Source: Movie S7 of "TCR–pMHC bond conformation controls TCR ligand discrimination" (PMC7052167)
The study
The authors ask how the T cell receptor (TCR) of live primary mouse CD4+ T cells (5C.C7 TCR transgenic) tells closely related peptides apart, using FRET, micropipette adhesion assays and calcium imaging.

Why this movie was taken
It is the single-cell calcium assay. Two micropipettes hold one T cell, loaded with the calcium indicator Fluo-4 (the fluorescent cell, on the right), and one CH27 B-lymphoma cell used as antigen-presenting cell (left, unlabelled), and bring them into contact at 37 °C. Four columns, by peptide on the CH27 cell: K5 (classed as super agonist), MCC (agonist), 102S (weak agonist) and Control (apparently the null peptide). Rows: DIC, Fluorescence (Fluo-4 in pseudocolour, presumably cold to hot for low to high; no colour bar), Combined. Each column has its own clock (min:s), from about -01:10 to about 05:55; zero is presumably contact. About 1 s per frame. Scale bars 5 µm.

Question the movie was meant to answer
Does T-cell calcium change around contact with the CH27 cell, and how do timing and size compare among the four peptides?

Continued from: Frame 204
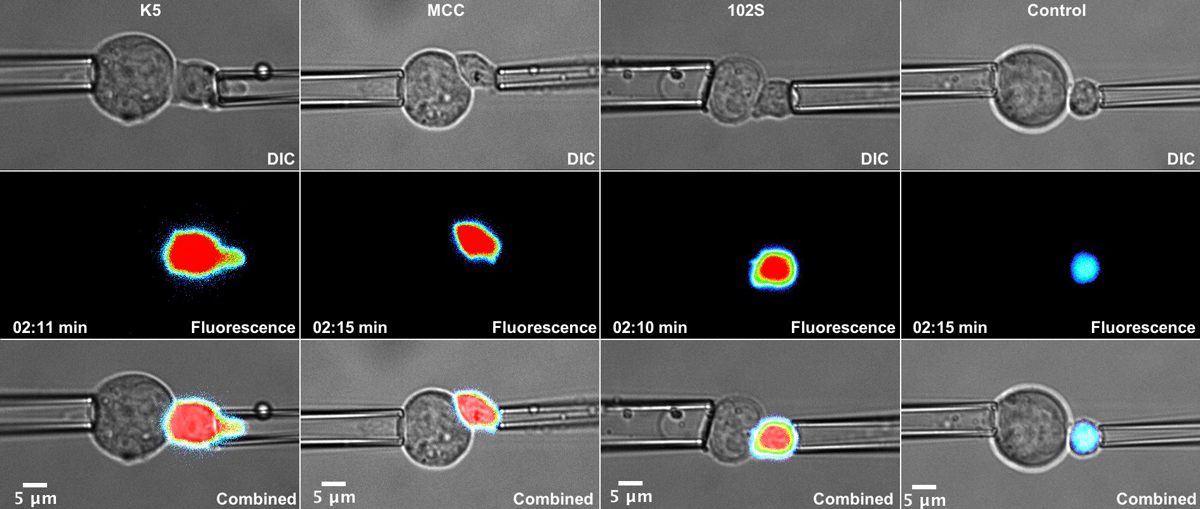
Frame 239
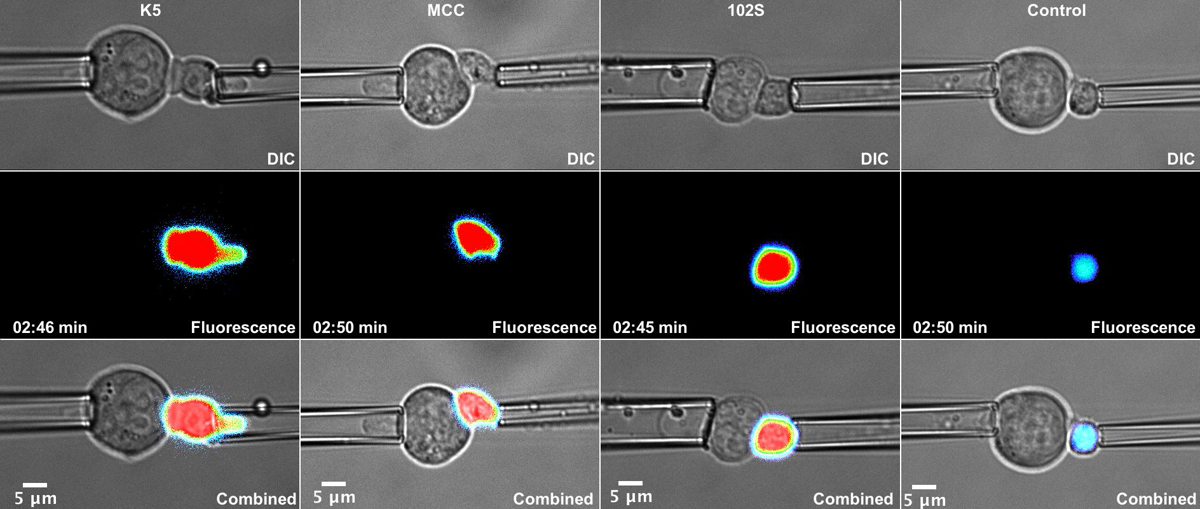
The 102S T cell keeps its calcium climbing well past two and a half minutes after contact and consolidates its contact. Its saturated centre widens mainly between about 130 and 146 seconds, then changes little to 165. Meanwhile the foot merges into the body and the cell presses a broad, flat face of about 7 to 8 µm against its CH27 partner, so the spreading lasts. Weak but continuing TCR signalling could sustain both Orai1 entry and actin at the contact, although filling of the cell's edges may brighten the signal slightly.

The K5 cell stays saturated and reshapes at the contact: its face against the CH27 cell squares off by about 143 seconds, then a shallow waist forms behind it by 166. Actin assembly at the contact with myosin tension behind it could produce this, but pipette suction may also pull the body. The MCC cell, equally saturated, becomes more tapered and notched near its pipette. The control cell loses its slight brightening by about 145 seconds and stays low to 170, despite small changes in outline.

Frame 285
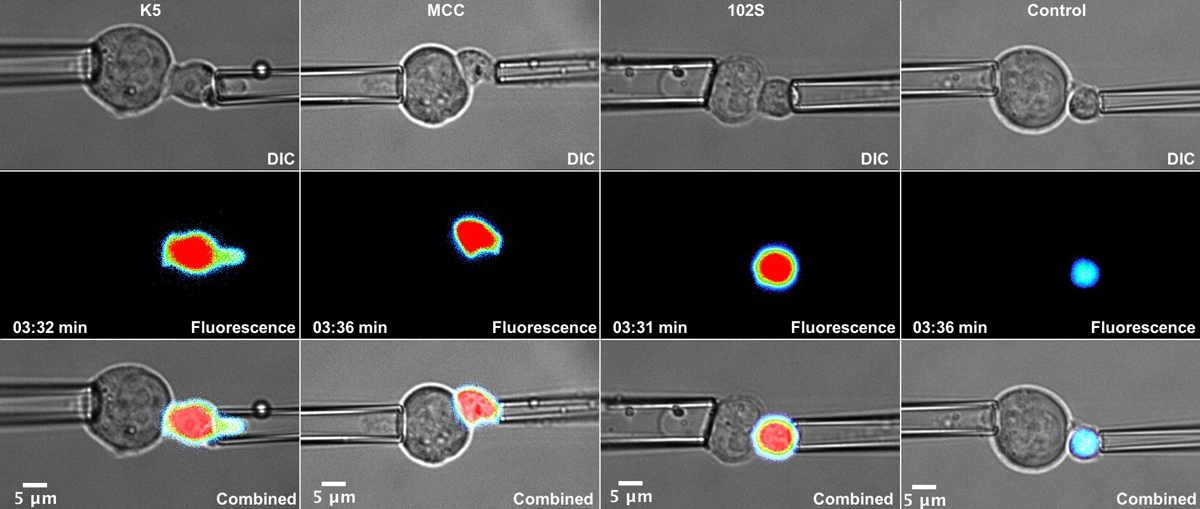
The K5 T cell's calcium signal appears to ease from its peak. Its saturated zone loses about a third of its area from about 176 to 212 seconds, most clearly beside the CH27 cell, and Fluo-4 also dims in the tail. Dimming at both ends suggests partial calcium decline, perhaps because pumps now outpace a weakening Orai1 entry; much of the body stays saturated, so signalling has not stopped. Thinning contributes at the contact, where a dim edge spreads along the CH27 surface from about 189 seconds, probably a thin actin-driven lamella. Bleaching or a focus shift could add to the loss, as granules in the CH27 cell also change appearance.

The 102S cell's saturated centre changes little to about 205 seconds, suggesting its slow climb has reached a plateau; its free side is rounded while its flat contact with the CH27 cell persists. The MCC cell stays saturated, with its notch deepening and partly smoothing.

The control cell brightens slightly from about 185 to 208 seconds, repeating its earlier small fluctuation. This is far below the other responses and probably reflects spontaneous change, focus or its continued rounding.

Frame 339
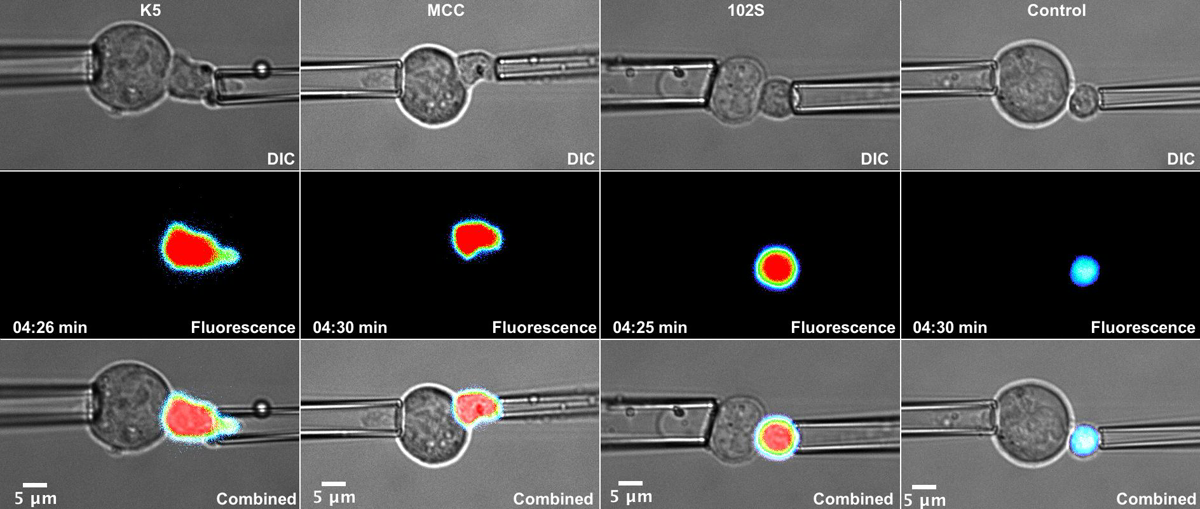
The K5 T cell reverses its apparent calcium decline while rebuilding its contact. Its saturated zone shrinks to a minimum near 218 seconds, rebounds by about 233, eases, and steps up again near 255 toward the CH27 cell. Over the same period the body fills in the dim edge along the CH27 surface and broadens into a wedge, while its tail in the pipette shortens from about 6 to 4 µm by 239 seconds. Cytoplasm therefore moves from the pipette toward the contact, through actin assembly there, cortical contraction or eased suction. Thickening could account for much of the regained brightness, but renewed Orai1 entry could add to it. The earlier dimming therefore looks temporary and partly a matter of shape, not the start of shutdown.

The MCC cell, still saturated, flattens its free side and then notches again beside the CH27 cell, so it keeps remodelling with calcium high. The 102S cell keeps its contact, but its saturated centre slowly shrinks by about a fifth, so its calcium may be easing or its focus shifting. The control cell creeps upward after about 230 seconds but remains low at 270, within its earlier fluctuations.

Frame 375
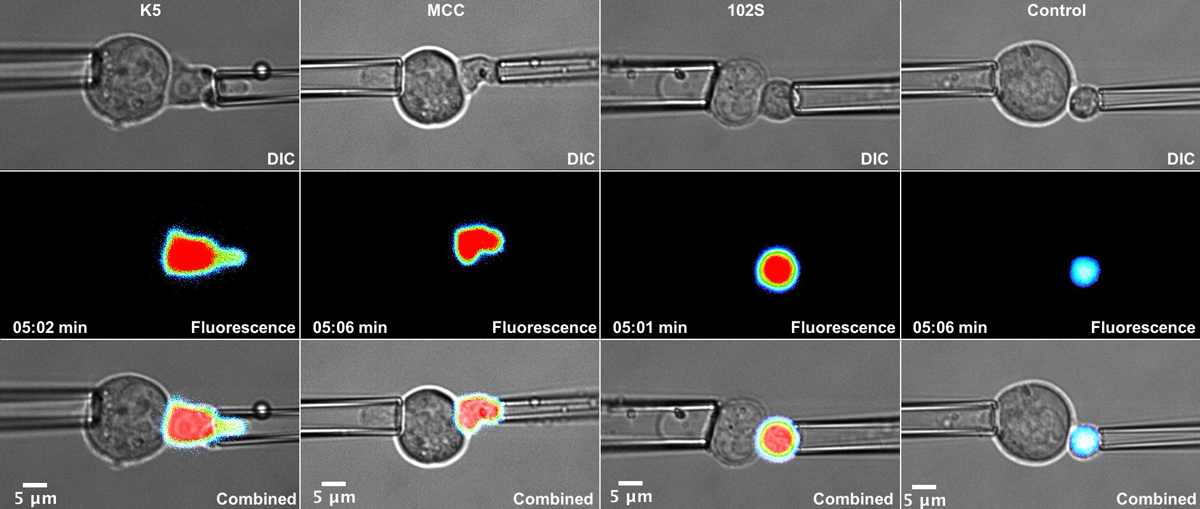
The three peptide-stimulated T cells hold high calcium five minutes after contact, so their differences now lie in shape more than signal. Such persistence probably reflects continuing Orai1 entry, supported by TCR engagement, although saturation hides changes in the K5 and MCC bodies.

The K5 cell keeps its broad, saturated body against the CH27 cell while its tail lengthens again inside the pipette, to about 6 µm, undoing the earlier shortening. Pipette suction probably draws cytoplasm back while cortical actin and adhesion hold the body on its partner. The tail's lower Fluo-4 fits its thinness.

The MCC cell deepens its notch gradually, becoming bean-shaped, with one lobe along the CH27 surface and the other toward the pipette, probably through continued actomyosin remodelling. The 102S cell keeps a flat contact, and its saturated centre holds nearly constant.

The control cell reaches its brightest level of the movie at about 297 seconds, then starts to dim. The climb is slow, over about a minute, and reaches only levels that the MCC cell showed before contact. A weak late calcium rise cannot be excluded, but the cell also rounds up and looks sharper than early in the movie, so shape and focus may contribute.

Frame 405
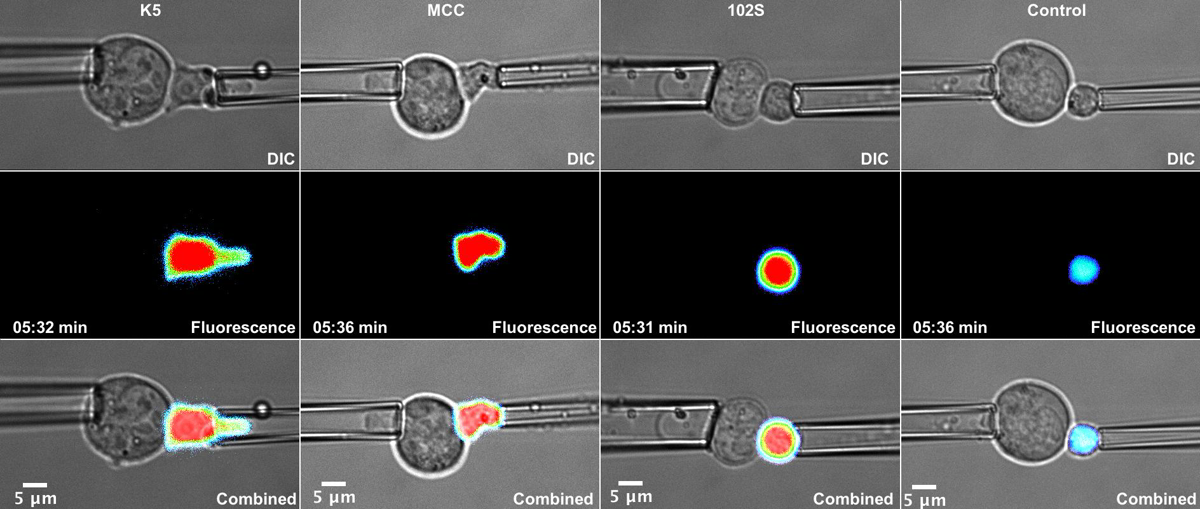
The MCC T cell keeps its grip and its shape as the whole pair drifts sideways. The CH27 cell and the pipette holding the T cell move together for most of these 30 seconds, and the B cell slips past the T cell's pipette by less than 1 µm. The T cell's lobe stays on the same part of the CH27 surface and becomes more angular without clearly lengthening. Such a firm hold probably depends on adhesion, in T cells typically LFA-1 binding ICAM-1, with TCR binding and cortical actin contributing; the movie does not show a force exerted by either cell.

The K5 cell redistributes its contact: one corner along the CH27 surface draws back while the opposite corner extends, with its tail nearly unchanged. Such lateral remodelling fits continuing actin turnover. Its saturated zone shrinks by about a tenth.

The MCC body and most of the K5 body stay saturated and the 102S cell holds its level, so calcium remains high beyond five and a half minutes. The control cell dims from its late maximum and stays low.

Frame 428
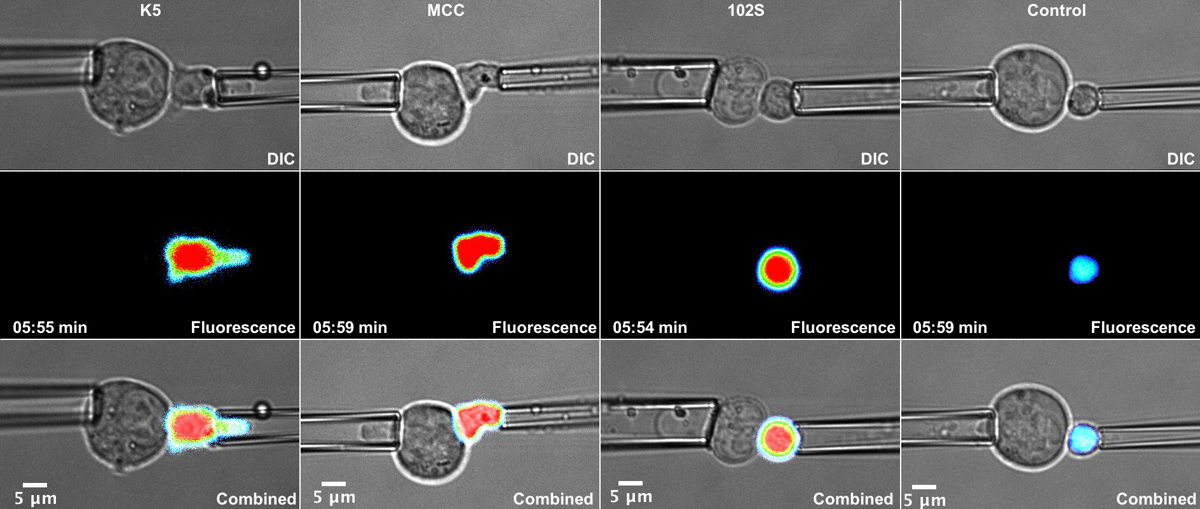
The K5 T cell again appears to let its calcium ease, gradually and while still attached. Its saturated zone shrinks by about a quarter over these 23 seconds, mostly beside the CH27 cell, where the body narrows and leaves a thin, dim foot along the partner's surface; the tail dims slightly too. As in the earlier dip, which reversed, cytoplasm drawn back from a thinning edge could explain much of this, with weaker Orai1 entry or bleaching adding to it.

The MCC cell stays saturated in its angular shape. The 102S cell stays bright on its flat contact, though its saturated centre shrinks further and is now about 30% smaller than around three minutes; slow calcium decline, rounding or focus could explain this. The control cell remains low to nearly six minutes.

Overall, calcium rose strongly in all three cells facing stimulatory peptide but only fluctuated weakly in the control, and the weak agonist gave the slowest, latest rise. K5's steepest gain nevertheless followed MCC's, and saturation, differing baselines and one cell per peptide prevent a ranking by amplitude.

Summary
A CD4+ T cell converts TCR recognition of peptide–MHC into cytosolic calcium: in T cells generally, Lck and ZAP-70 activate PLCγ1, IP3 empties the ER store, and Orai1 entry sustains the rise. Before contact, T cells needed no antigen to fluctuate. The K5 cell crawled and repolarised, the MCC signal wavered, and the 102S cell drifted upward. After contact near time zero, the K5 cell rose modestly from about 6 seconds, peaked near 25 and dipped; from about 40 it climbed again, most steeply at 48–53 seconds. The MCC cell showed small peaks near 22 and 30 seconds and rose steeply from about 39. The 102S cell gave a small transient peak near 48 seconds, began its sustained, slower climb at about 69, faltered near 114, reached a plateau by roughly two and a half to three minutes, then eased slightly. The control cell only fluctuated weakly, brightest near 297 seconds. The K5, MCC and, later and less, 102S cells spread onto their partners after their calcium rose, probably through actin assembly. K5 dimmed partly and temporarily from about 176 seconds, and again toward the end.

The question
The movie answers partly. Calcium clearly rose after contact in the K5 and MCC cells, and probably in response to peptide in the 102S cell, while the control showed only weak fluctuations. Compare the pre-contact frames, 00:12–00:16, 01:33–01:37 and the last frame. Timing separates the weak agonist, slowest and latest, from the two stronger peptides. That fits its shorter binding: about 11 seconds for T102S against 44 for MCC in AND TCR T cells (PMC9718779). Timing does not order K5 and MCC: K5 began first, at about 6 seconds, and both left their dips at about 40 seconds, but MCC's steepest gain came about eight seconds earlier. Size cannot be ranked among K5, MCC and 102S, because display saturation, unequal baselines and single-wavelength dye intervene. One cell per peptide also leaves cell-to-cell variation unknown.

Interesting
First, small transients preceded the main rise, clearly in K5 and possibly in MCC and 102S. Store release followed by Orai1 entry could explain this, or a contact that strengthened with time. The two K5 steps are fairly certain, their cause is not; calcium-free medium or Orai1 block should remove the second step if it is entry.

Second, spreading followed calcium in all three stimulated cells: K5's contact nearly doubled after its surge, MCC extended its lobe tens of seconds after its jump, and 102S pushed out a foot about 15 seconds after its rise began. Calcium might help trigger spreading, or both may follow TCR signalling at different speeds. The order is not universal: T cells touching anti-CD3 beads began pushing before calcium rose (PMC3091878). Confidence is low with one cell each; imaging F-actin and ratiometric calcium in many cells, with calcium clamped or raised by ionomycin, would test it.

Third, the K5 cell's dimming followed by recovery coincided with thinning and refilling at the contact, and with cytoplasm moving into and out of its pipette. It could be real calcium oscillation or just changing cell thickness. I favour a large shape contribution, with moderate confidence; a ratiometric dye or a co-loaded calcium-insensitive dye would separate them.

